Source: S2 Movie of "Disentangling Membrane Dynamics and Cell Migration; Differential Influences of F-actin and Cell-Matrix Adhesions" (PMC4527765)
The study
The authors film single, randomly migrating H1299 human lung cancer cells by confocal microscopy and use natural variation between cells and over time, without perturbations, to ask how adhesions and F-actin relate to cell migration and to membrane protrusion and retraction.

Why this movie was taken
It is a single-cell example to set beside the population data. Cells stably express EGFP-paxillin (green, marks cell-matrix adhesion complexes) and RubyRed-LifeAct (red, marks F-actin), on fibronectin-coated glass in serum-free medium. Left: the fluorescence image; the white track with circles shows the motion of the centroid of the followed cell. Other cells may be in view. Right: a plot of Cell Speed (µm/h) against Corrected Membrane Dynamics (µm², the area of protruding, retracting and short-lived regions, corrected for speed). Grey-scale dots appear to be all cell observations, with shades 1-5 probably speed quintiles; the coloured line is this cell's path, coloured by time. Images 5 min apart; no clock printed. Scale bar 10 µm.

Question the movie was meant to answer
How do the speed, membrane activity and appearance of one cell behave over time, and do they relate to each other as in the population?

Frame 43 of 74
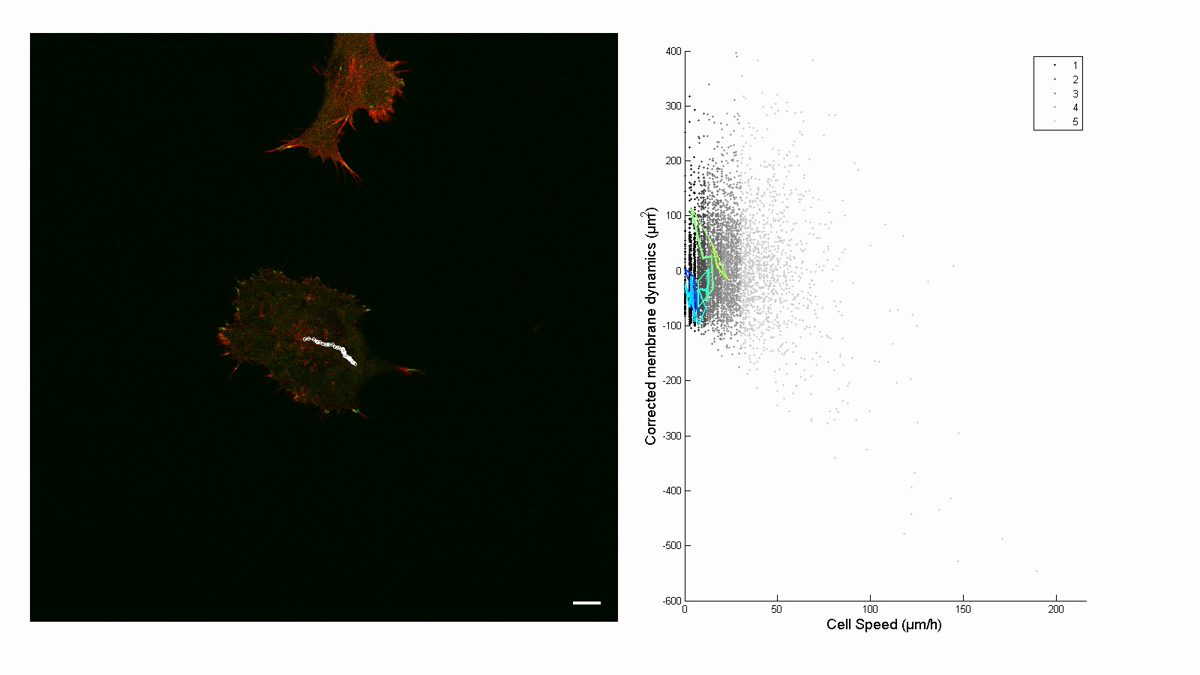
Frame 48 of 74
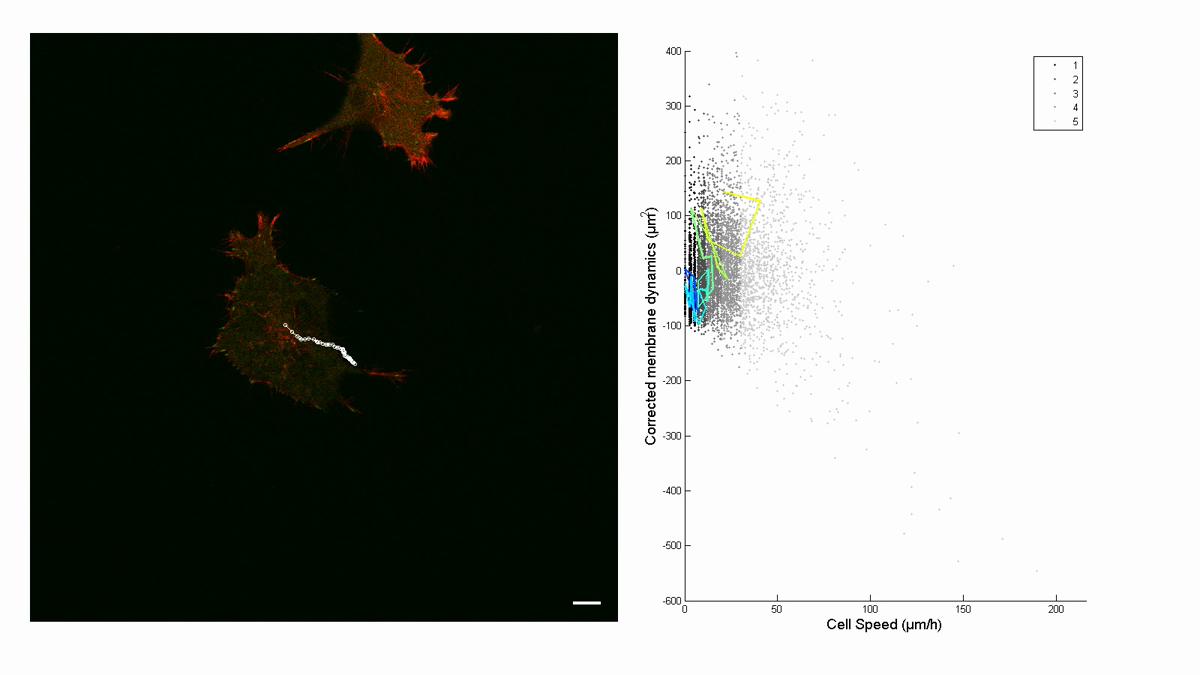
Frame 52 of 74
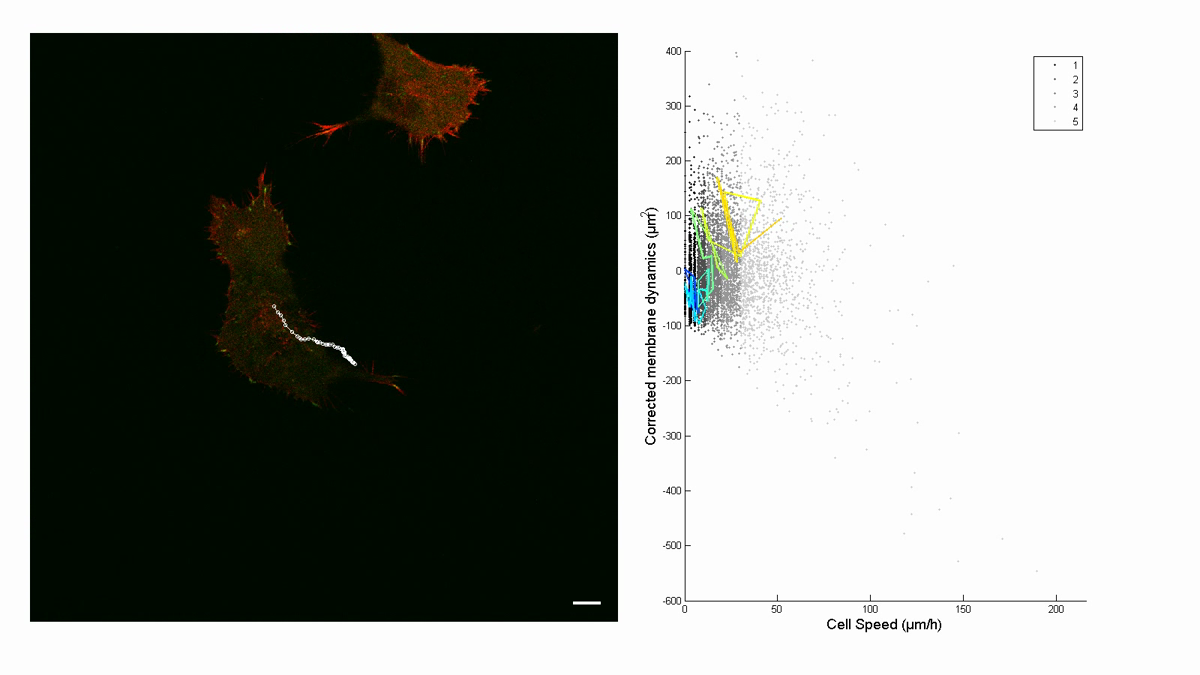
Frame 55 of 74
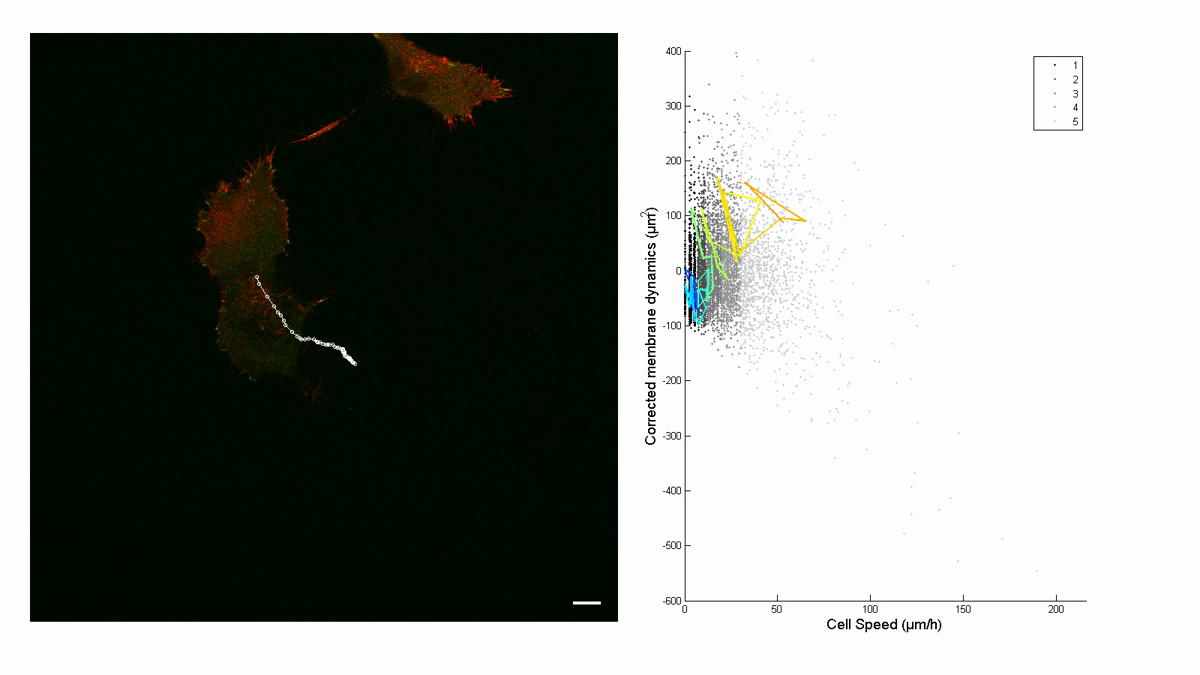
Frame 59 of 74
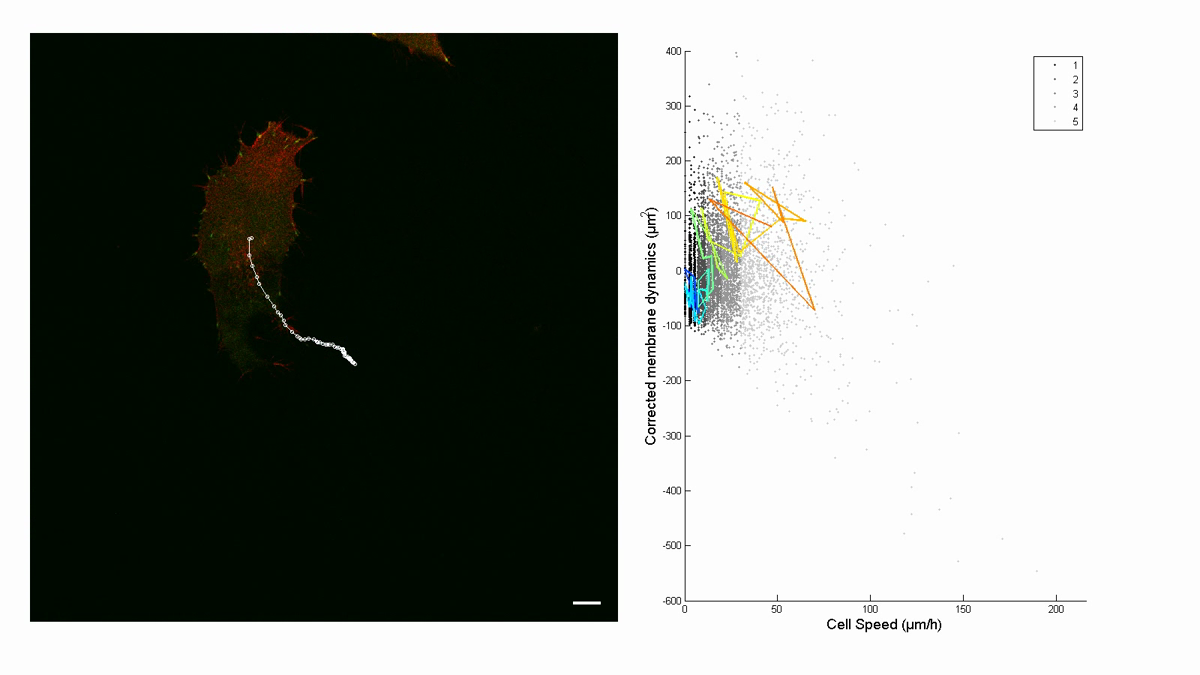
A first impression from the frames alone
Edge restlessness seems to go with actin bursts, speed with rear adhesion release. Seen: corrected activity rises while LifeAct-rich edges appear (flank protrusion about frames 39-40, spikes at 44, shoulder ruffle at 70), each time at only 3-8 µm/h. The fastest steps (about 65 µm/h near frame 54, 70 near 57-58) fall where the paxillin-tipped tail or flank strand disappears. Inference: actin assembly may set membrane activity while adhesion turnover sets net speed, two partly separable controls in one cell. Caveats: losing tail area itself shifts the centroid, and these events were picked by eye.

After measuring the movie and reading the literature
Cell speed bursts mix front growth, rear retraction
In this one lung cancer cell the fastest steps combine growth at the front with shrinkage at the back, and its 'edge restlessness' does not follow edge actin brightness but is partly an effect of comparing edge changes over ten minutes with speed over only the last five.

Two tests the claim needs could not be finished: following the nucleus through the fastest step, and a regression over all cells. What follows rests on one cell for actin and adhesions, and three for timing.

A slow, spread lung cancer cell elongates and starts to move. The first reader saw membrane activity rise with LifeAct-rich edges while the cell hardly moved, and speed peak when rear adhesions let go. The plotted values are real (3 of 3 activity events), and plotted speed is the step from frame t to t+1.

Rear release is the larger part of one of the two fastest steps. At 53→54 a paxillin-tipped flank strand disappears and area loss gives 41 of 63 µm/h; at 57→58 area gain gives 42 of 63. The nucleus moves near 21 µm/h at 53→54, so that peak is mostly a change of outline. In the reader's favour, paxillin spot loss follows speed and not corrected activity, and area loss follows speed more than same-step gain in 3 of 3 cells.

The actin half does not hold as stated. LifeAct-rich protrusions are visible, but in frames 44-74 neither edge brightness nor bright-edge area rises with corrected activity, and LifeAct falls with it in the population. Assembly itself was not measured.

A timing effect contributes. Dynamic area combines protrusion over t-1→t and retraction over t→t+1, while the speed subtracted is the second step only. Previous-step speed still predicts corrected activity with current and next speed controlled in S2 and S3 (0.38, 0.39); in S1, with the authors' masks, area change depends equally on both steps. It does not explain everything: only one of the three highlighted events, frame 70, followed a clearly fast step by the plotted speeds, and that frame has a real ruffle.

The same mismatch enters 'fast cells shrink'. Calculated the paper's way, net area change against speed gives -0.49, -0.52 and -0.52; matched to one step it gives -0.13, -0.25 and -0.22. A weak link remains in two of three.

The paper already proposes actin for membrane activity and adhesions for migration, and plots adhesion features of this cell; the same group described tail-retraction cycles in this line. What is left is a caution about the measure, testable in the deposited dataset.

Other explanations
1. Actin assembly sets membrane activity (first reader). For: LifeAct-rich protrusions seen. Against: no positive link of edge brightness with CMD in frames 44-74; population LifeAct per cell and per adhesion falls with CMD (Fig 6F-G). As stated 0.15. Local actin-driven protrusion adding area is established; brightness is not assembly rate, so assembly itself is untested.
2. Rear release sets speed. For: strand loss at 53→54; spot loss follows speed; loss correlates with speed more than same-step gain in 3 of 3 cells (0.79/0.63, 0.71/0.46, 0.71/0.48); Fig 2C retraction rises most. Against: 57→58 is two thirds gain; summed gain exceeds loss in S2; nucleus slow at 53→54. Contributor 0.75; main control 0.25.
3. Peaks are only thin tail leaving the mask. For: 1 of 3 (62→63) halves. Against: 2 of 3 survive. For all peaks 0.15.
4. Segmentation error. My mask breaks the strand at 46→47, but r with plotted speed is 0.94 (S2) and 0.97 (S3). 0.1.

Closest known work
Nearest: PMC4527765 (source, opened): same two-module claim and same cell; differs in that LifeAct intensity falls with CMD and single events are not analysed. PMC4749554 (opened, passages): same H1299 P/L line and group; Discontinuous mode cycles lateral protrusion, polarization, tail retraction, and retraction but not protrusion size corresponds strongly with speed; population-level, not CMD in the passages read. What is left as new is only the interval mismatch in the corrected measure and in net area change. Not opened, openings only: PMC3938764 (speed and adhesion/actin features), PMC10881163 (abrupt fibroblast rear retraction).

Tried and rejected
Perinuclear LifeAct spot as internal marker: too noisy (up to 457 µm/h). Automatic nucleus tracking loses the nucleus between 57 and 59. First segmentation cropped the panel top; redone. Frame-to-frame differences of image features: mostly null; lost spots against speed change 0.39 (p 0.04). S2 slow frames after fast against slow steps: only 2 and 3, too few. Whole-movie S2 net area change: -0.23 paper-style, 0.00 same-step. Many features were tested, so single p values near 0.04 carry little weight.

